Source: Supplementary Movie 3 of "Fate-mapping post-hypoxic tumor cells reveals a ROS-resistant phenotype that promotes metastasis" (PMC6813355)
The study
The authors build a genetic system that permanently marks cells that have experienced low oxygen, and use it in 2D culture, spheroids, organoids and mouse models of breast cancer to follow what those cells do.

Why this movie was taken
It is part of the validation of the triple-transgenic mouse. Its cells carry a hypoxia-controlled Cre (4xHRE-CRE-ODD), the mT/mG reporter, and MMTV-PyMT, which drives mammary tumors. Cells express tdTomato (red) by default; if Cre becomes active under low oxygen, they switch permanently to GFP (green). Overlap of red and green looks yellow or orange. An organoid from a mammary tumor of this mouse, described as large, is embedded in 3D Matrigel and cultured under 20% O2 with FGF-supplemented medium. Single panel, merged red and green fluorescence. Time lapse over a 10-day period, 10 frames; the exact interval is not stated and no clock is printed. Scale bar 100 µm.

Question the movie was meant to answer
How do the organoid's size, shape and red and green reporter signals behave over days of culture under 20% O2, and where in the organoid is each colour found?

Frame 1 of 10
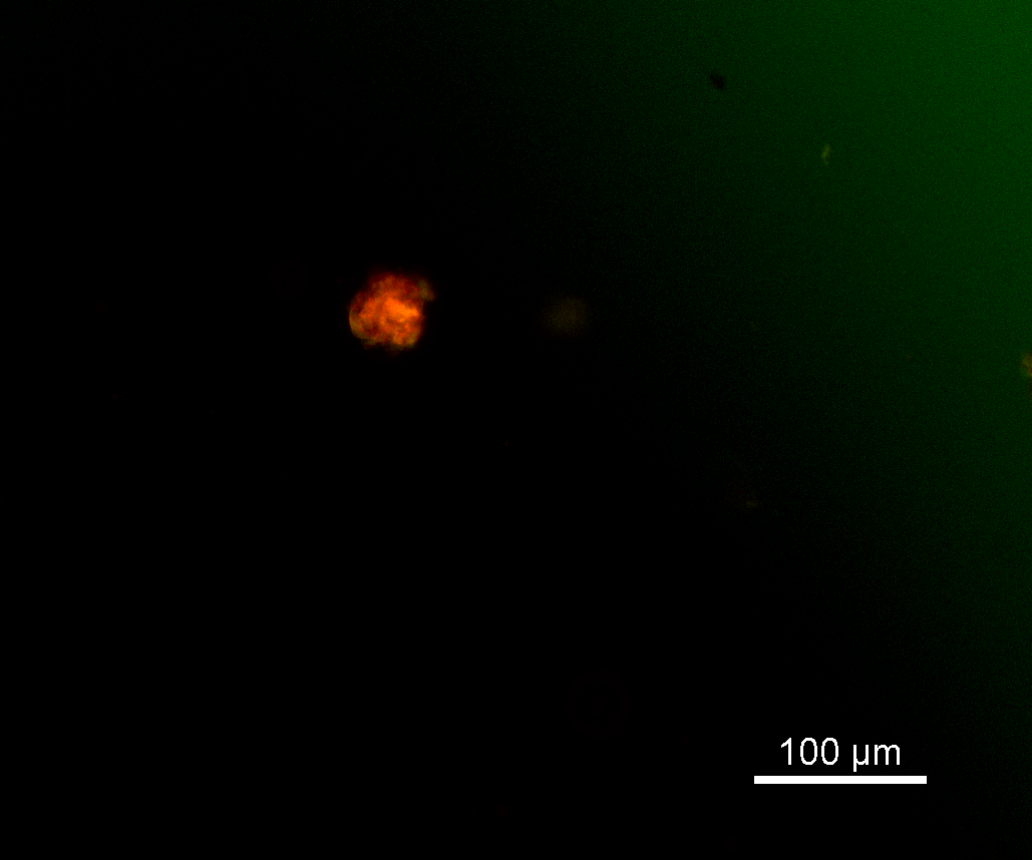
This organoid is a small clump of PyMT-driven mammary tumor cells, seeded in Matrigel, which supplies the basement-membrane contacts they survive on, and fed FGF, which in other mammary cultures promotes growth and budding. Each cell carries an oxygen-history switch. In well-oxygenated cells, prolyl hydroxylases mark HIF-α, and the ODD domain fused to Cre, for VHL-dependent destruction; when oxygen falls, HIF drives Cre from its response elements and the Cre protein persists. Cre then excises the tdTomato cassette, and the cell and its descendants express membrane GFP for good. The culture sits at 20% O2, so the test is whether growth alone lets consumption outrun diffusion and creates a hypoxic interior.

At the start the organoid is compact, lumpy and only about 45–50 µm across, probably a few dozen cells. In other tissues, oxygen penetrates roughly 100–200 µm, so its centre should be well supplied. TdTomato dominates throughout, meaning most cells have not switched. Some green-channel signal overlaps it, mainly in the body and at the rim, but no cells are clearly GFP-only. That overlap could be autofluorescence, bleed-through or cells switched in the original tumor that still hold tdTomato; the diffuse haze outside the organoid is background, not GFP-positive cells.

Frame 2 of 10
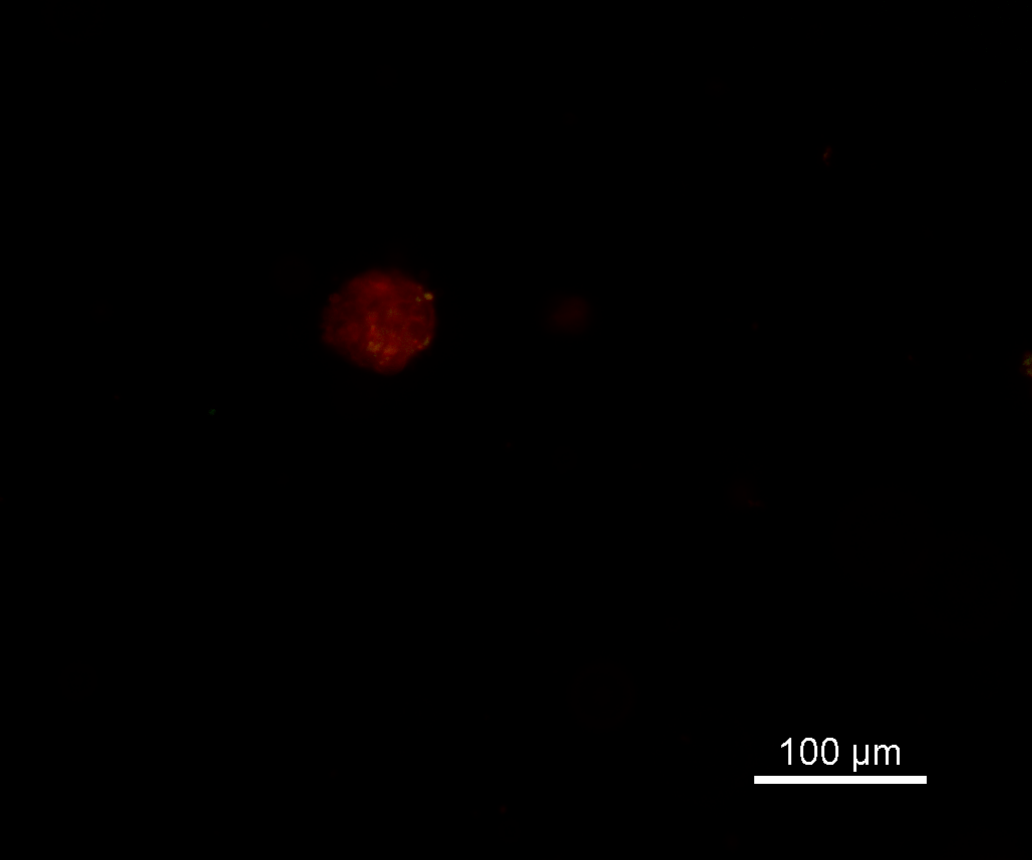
The tumor cells have rebuilt their clump into a rounder, smoother epithelial ball, probably by tightening cadherin-based junctions and settling against the Matrigel. The organoid has also grown, from just under 50 µm to roughly 60–65 µm across. If it is near-spherical, its volume has about doubled, which fits PyMT- and FGF-driven proliferation, although cell spreading or fluid uptake could contribute.

TdTomato still fills the ball, so most cells show no sign of a Cre switch. At this radius of about 30 µm, diffusion should still keep the centre oxygenated. Green overlap is now confined to small puncta in one part of the body and at the rim, more like autofluorescent debris or dying cells than the membrane outlines of GFP-expressing cells. Debris beside the organoid keeps its tdTomato-channel brightness but loses its green, and the background haze is gone, so weak green is probably no longer recorded. The loss of broad overlap therefore counts neither for nor against earlier switching. TdTomato per area has fallen by about half, which focus or the spreading of cell membranes could explain without lower expression.

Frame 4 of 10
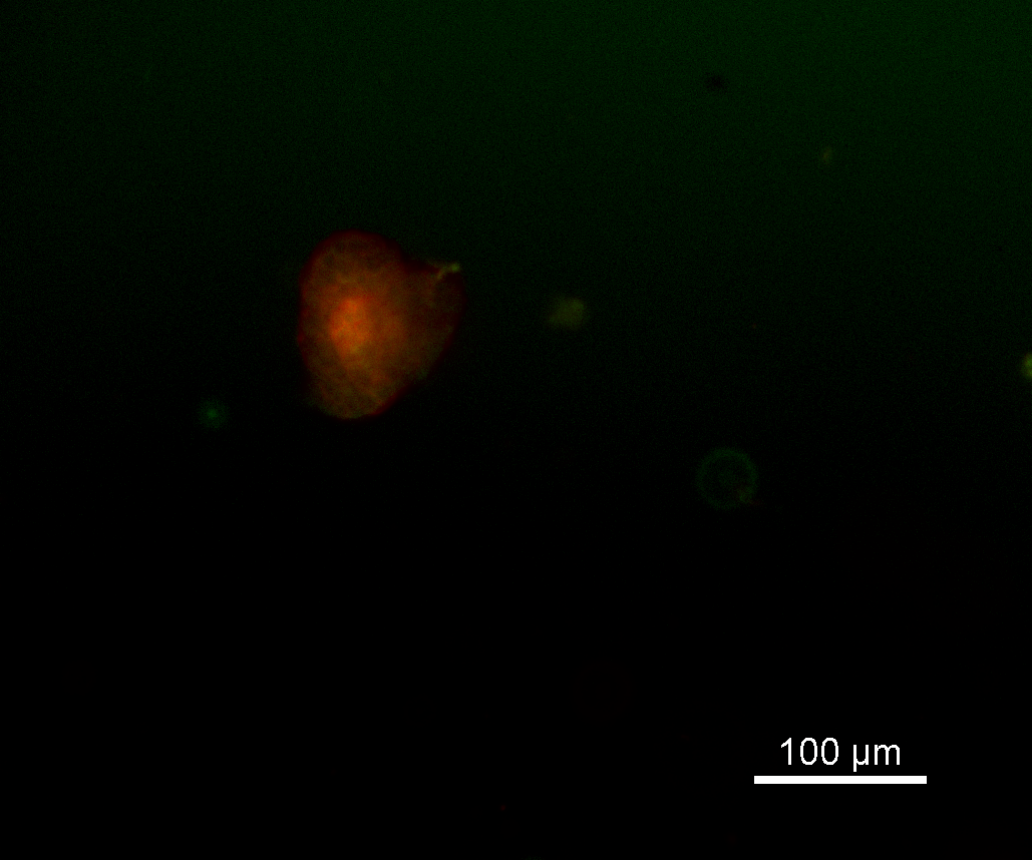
The tumor cells have kept proliferating, and the organoid no longer grows evenly: after passing through a still-round stage about 75–80 µm across, the ball has become a lobed mass about 95–110 µm across, with a shoulder pushing out beside a notch. If its depth grew in step, volume rose about fourfold, though flattening would lower that. Uneven division, local cell rearrangement or resistance from the Matrigel could produce the lobe; FGF-driven budding is a reasonable guess. A small overlapping strand now sits at the notch, near the earlier rim puncta, and may be trapped debris or a dying cell.

TdTomato persists throughout and dominates a thin outer rim, while green-channel overlap spreads through the interior. An oxygen gradient is a poor explanation: the share of green relative to tdTomato levels off within about 10 µm of the surface and then stays flat to the centre, so the brighter middle mostly reflects thicker tissue. On the side facing the haze, the rim is even darker in green than the medium outside, which suggests an optical edge effect. The returned haze and the green gained by nearby debris also point to changed imaging. No GFP-only cells are distinguishable, so Cre switching is not established.

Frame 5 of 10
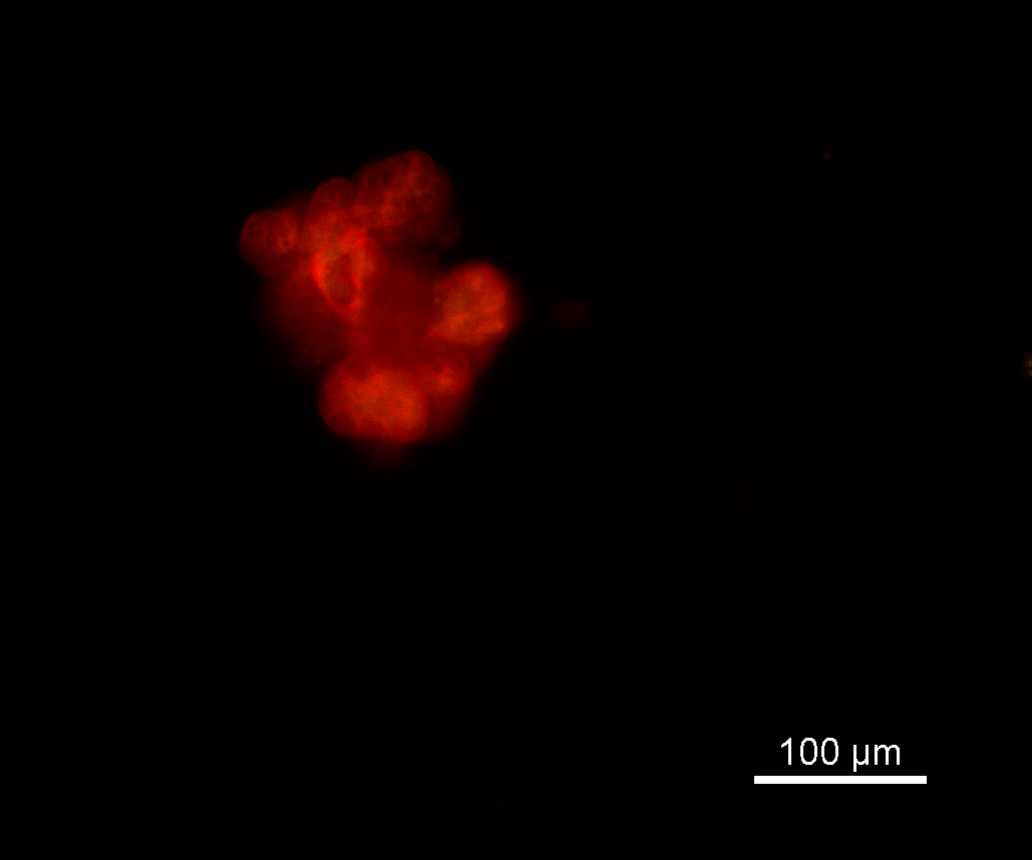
The tumor cells have switched from growing as one mass to budding in several directions, and the earlier shoulder is now one of at least five rounded lobes around a dimmer central body. The organoid spans roughly 160–180 µm, with buds about 30–60 µm wide. PyMT- and FGF-driven division probably supplies the cells, while local differences in proliferation, adhesion and matrix resistance could shape the buds. Membrane tdTomato outlines dark, cell-sized interiors in the upper buds, showing that they are multicellular. A bright-walled oval gap near the buds' base could be a lumen or a fold between lobes.

Budding adds surface and keeps many cells within about 30 µm of the Matrigel, which should ease oxygen supply there; the central body is the likelier place for depletion. TdTomato dominates throughout, with only faint green overlap in the thick buds and no GFP-only cells. The broad interior overlap in frame 4 was therefore probably largely imaging-related, since true switching is permanent, although stronger tdTomato display could mask weak GFP.

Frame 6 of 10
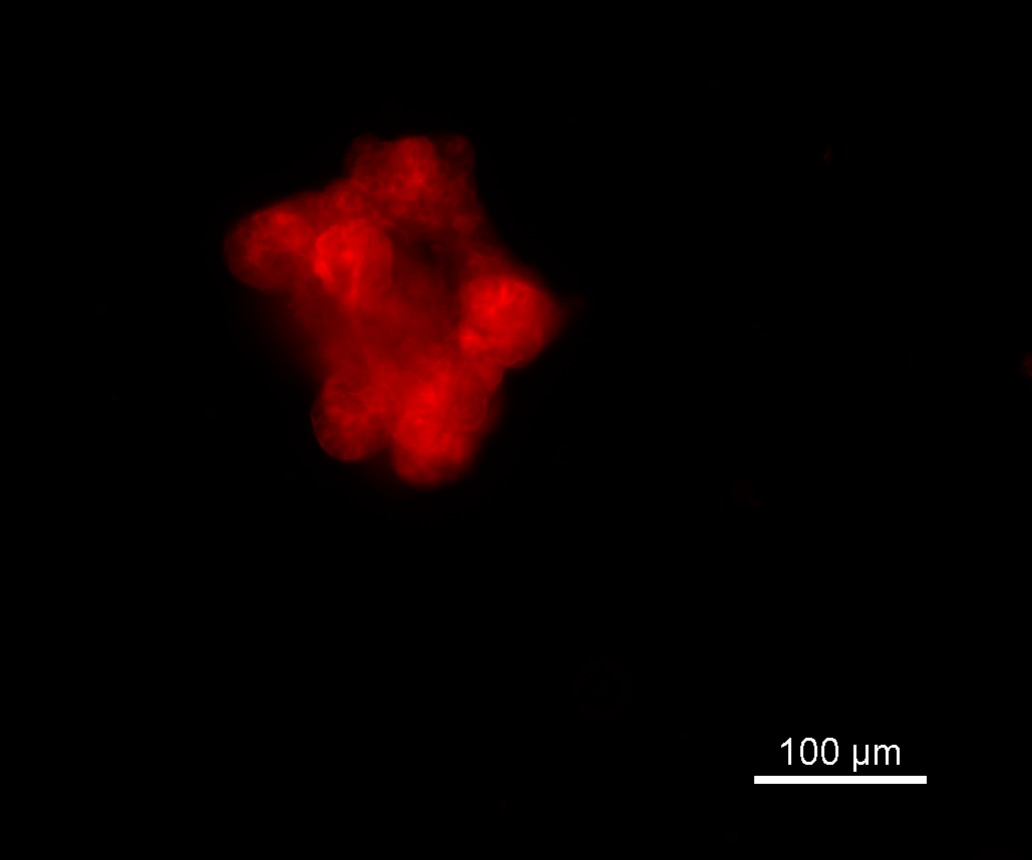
The tumor cells keep proliferating and remodelling their buds, but the organoid widens more slowly, from roughly 160–180 to 195–205 µm. Two lobes separated by a cleft now stand where one broad bud sat at the lower end, and the top bud carries about three small knobs. Bud splitting is likely, though the small neighbouring bud may simply have enlarged. The notch between the top and side buds is now bridged by dim tissue around a dark pocket, perhaps trapped matrix or a deep fold. The oval gap has given way to a rounded bud with only a slit, making a stable open lumen less likely, although focus may have shifted.

TdTomato marks every lobe. The green channel is empty across the whole field, debris included, so this frame carries no information about GFP: it neither shows that switching is absent nor tells us what the earlier overlap was. The budding programme can be followed here, but the oxygen history cannot.

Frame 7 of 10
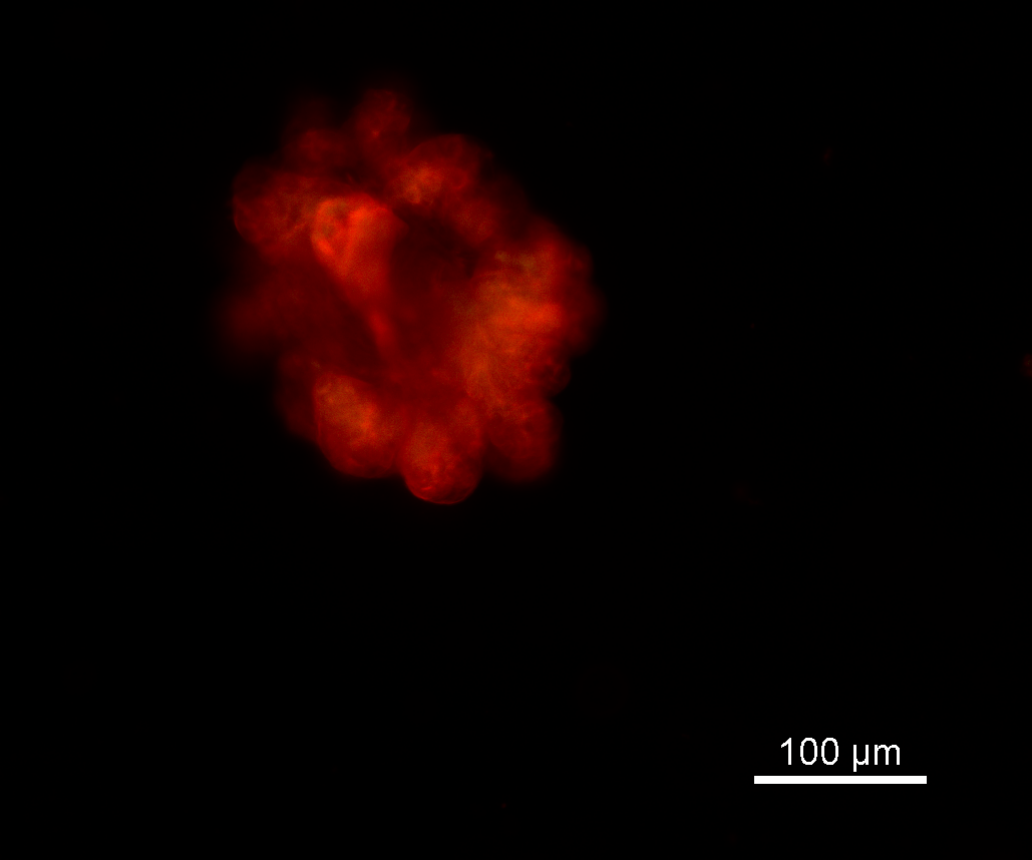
The tumor cells are still proliferating and branching: the organoid now spans about 220–245 µm, and roughly ten lobes ring a dim centre. The top bud has given way to several separate lobes, a third lobe stands at the lower end, and the side bud has broadened into a knobbly mass, consistent with repeated bud splitting. One inner bud now tapers into a stalk toward the centre, perhaps stretched by its neighbours' outward growth; a small bright-walled opening in its broad end recalls the earlier oval gap.

Green overlap returns in lobe interiors, the stalked bud and the side mass, under rims where tdTomato dominates. It is only slightly stronger for a given tdTomato brightness than at frame 5 and lies largely in the corresponding buds, so bleed-through or autofluorescence could account for most of it. It does not simply follow tdTomato, however: the side mass carries more green than equally tdTomato-bright parts of the stalked bud. That leaves some Cre switching possible, since newly switched cells would carry GFP and leftover tdTomato together. No GFP-only cells are distinguishable. At about 115 µm radius, hypoxia is possible, but the dim centre, which could be hollow, dying or out of focus, is not where the overlap is strongest.

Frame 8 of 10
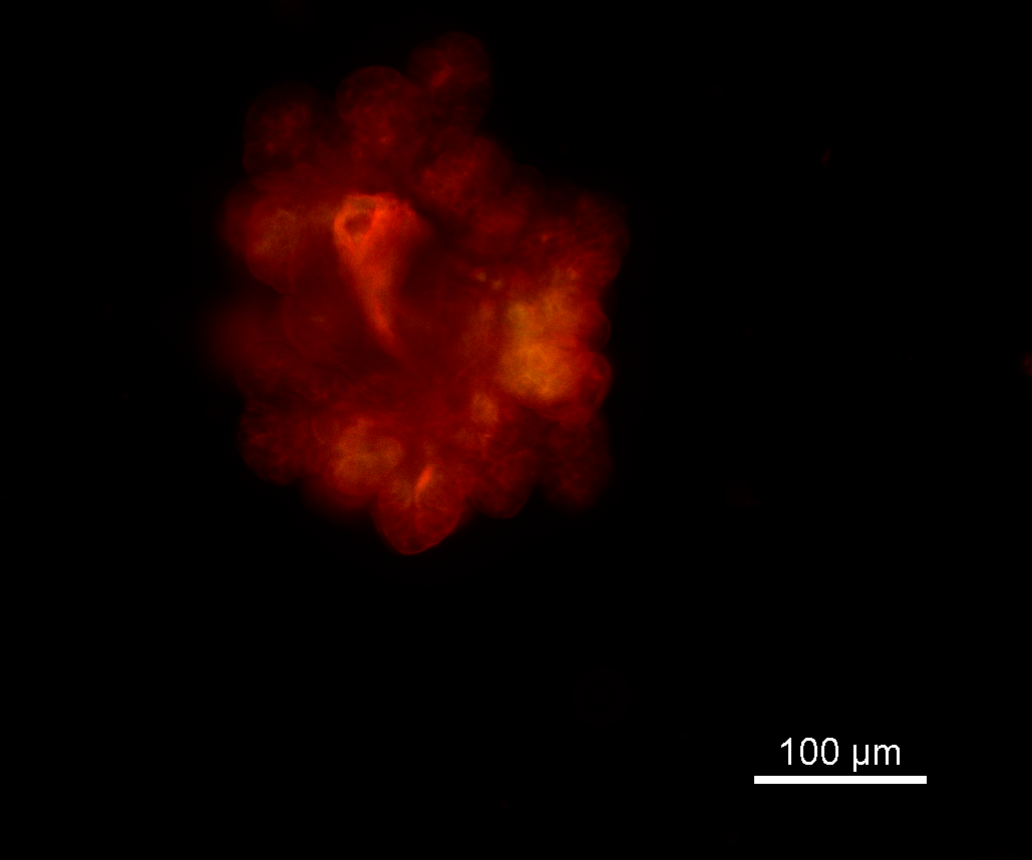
The tumor cells keep proliferating, mainly lengthening the organoid: it now spans about 300 by 240 µm, up from roughly 240 by 215. The top lobes have enlarged and pushed outward, and small tdTomato-positive buds line the side mass. Dim tissue has closed over much of the dark pocket beside the stalked bud. That bud's bright-walled opening, already present one frame earlier, is now sharper, about 20 µm between its walls. A hollow that returns at the bud's broad end could be a small lumen or the mouth of a cup-shaped fold.

Green overlap has concentrated in the side mass, in a patch about 45 by 60 µm behind tdTomato-dominant rim buds, with weaker patches in the lower lobes and the stalked bud. The stalked bud is brightest in tdTomato, yet at matched tdTomato brightness it carries only about half the green of the side mass. Since the previous frame the side mass has gained most while an upper-lobe patch faded, which neither bleed-through nor one change of display gain would produce. Recent Cre switching in locally oxygen-poor, crowded cells is the more attractive reading, with residual tdTomato explaining the overlap. Autofluorescent dying cells or focus remain possible. The dim centre still lacks strong green signal.

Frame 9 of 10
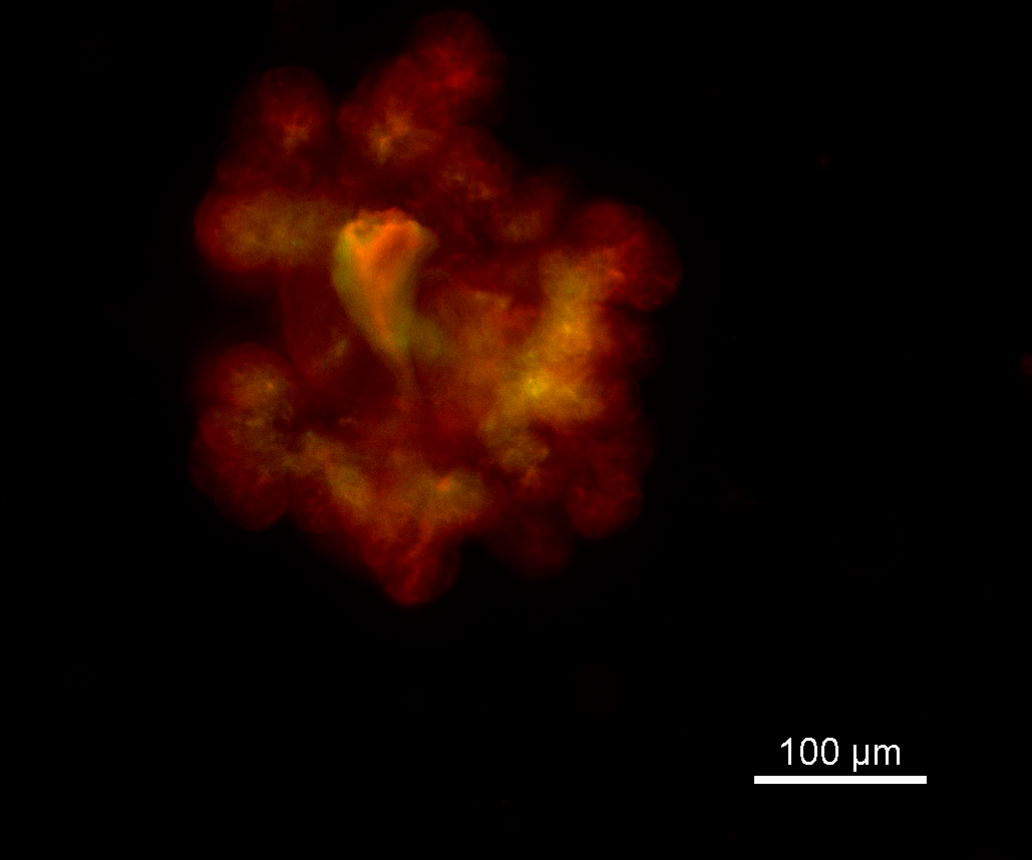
The tumor cells keep proliferating and pushing their lobes outward, taking the organoid from about 300 by 240 to 345 by 285 µm and deepening the cleft between the two side lobes opposite the side mass. Green overlap has spread from patches into the cores and bases of most lobes, including a band about 125 µm long in the side mass, while tdTomato still dominates the outer buds. This fits Cre switching where crowded cells outpace oxygen supply, with better-oxygenated cells building the tips. Expansion of already switched cells could add to it.

The stalked bud, only weakly green before, now has a greener flank on both sides of its tdTomato-bright core. At matched tdTomato brightness its green has risen about threefold, against about twofold in the side mass, so a display change alone would not produce the pattern. Thickness or autofluorescent dying cells could contribute. The overlap fits switched cells still holding tdTomato; clear GFP-only cells remain absent. The opening at the bud's broad end persists as a shallow hollow under a scalloped rim, which looks more like the mouth of a cup or folded sheet than a closed lumen.

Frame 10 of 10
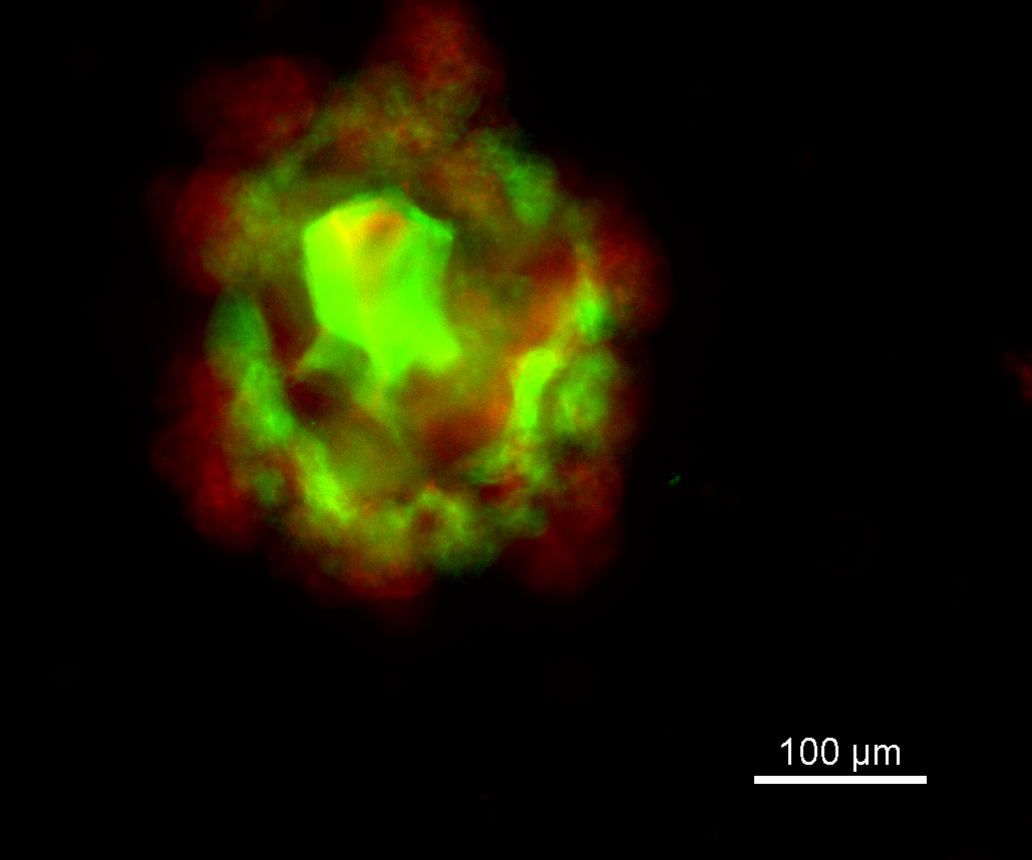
The tumor cells now show the clearest sign yet of Cre switching: GFP dominates a broken inner ring, typically about 40 µm inside buds that still carry tdTomato. Because many rims stay tdTomato-dominated and debris at the field's edge shows no green, higher display gain alone cannot explain the pattern, though it may exaggerate the jump. TdTomato in the newly GFP-dominated tissue is about as bright as before, so the change is a rise in GFP rather than visible loss of tdTomato; switched cells probably still hold old protein, or unswitched cells overlie them. A hypoxic interior with an oxygenated proliferating edge fits this arrangement, but switching is permanent, so GFP reports past rather than present hypoxia.

The stalked structure is now embedded in an angular, GFP-dominated mass about 90 by 100 µm with tapering arms. Its tdTomato-bright core still has a stalked form, about 50–60 µm wide, with a thin web extending from one flank. Most of the apparent broadening is therefore GFP-rich tissue around that core, probably flanks that have switched, with some real spreading of the web. The outline suggests a sheet under tension, though dying-cell autofluorescence could add brightness and the display is saturated there. GFP-rich tissue also bridges the side cleft. Expansion has slowed, to about 300 by at least 360 µm.

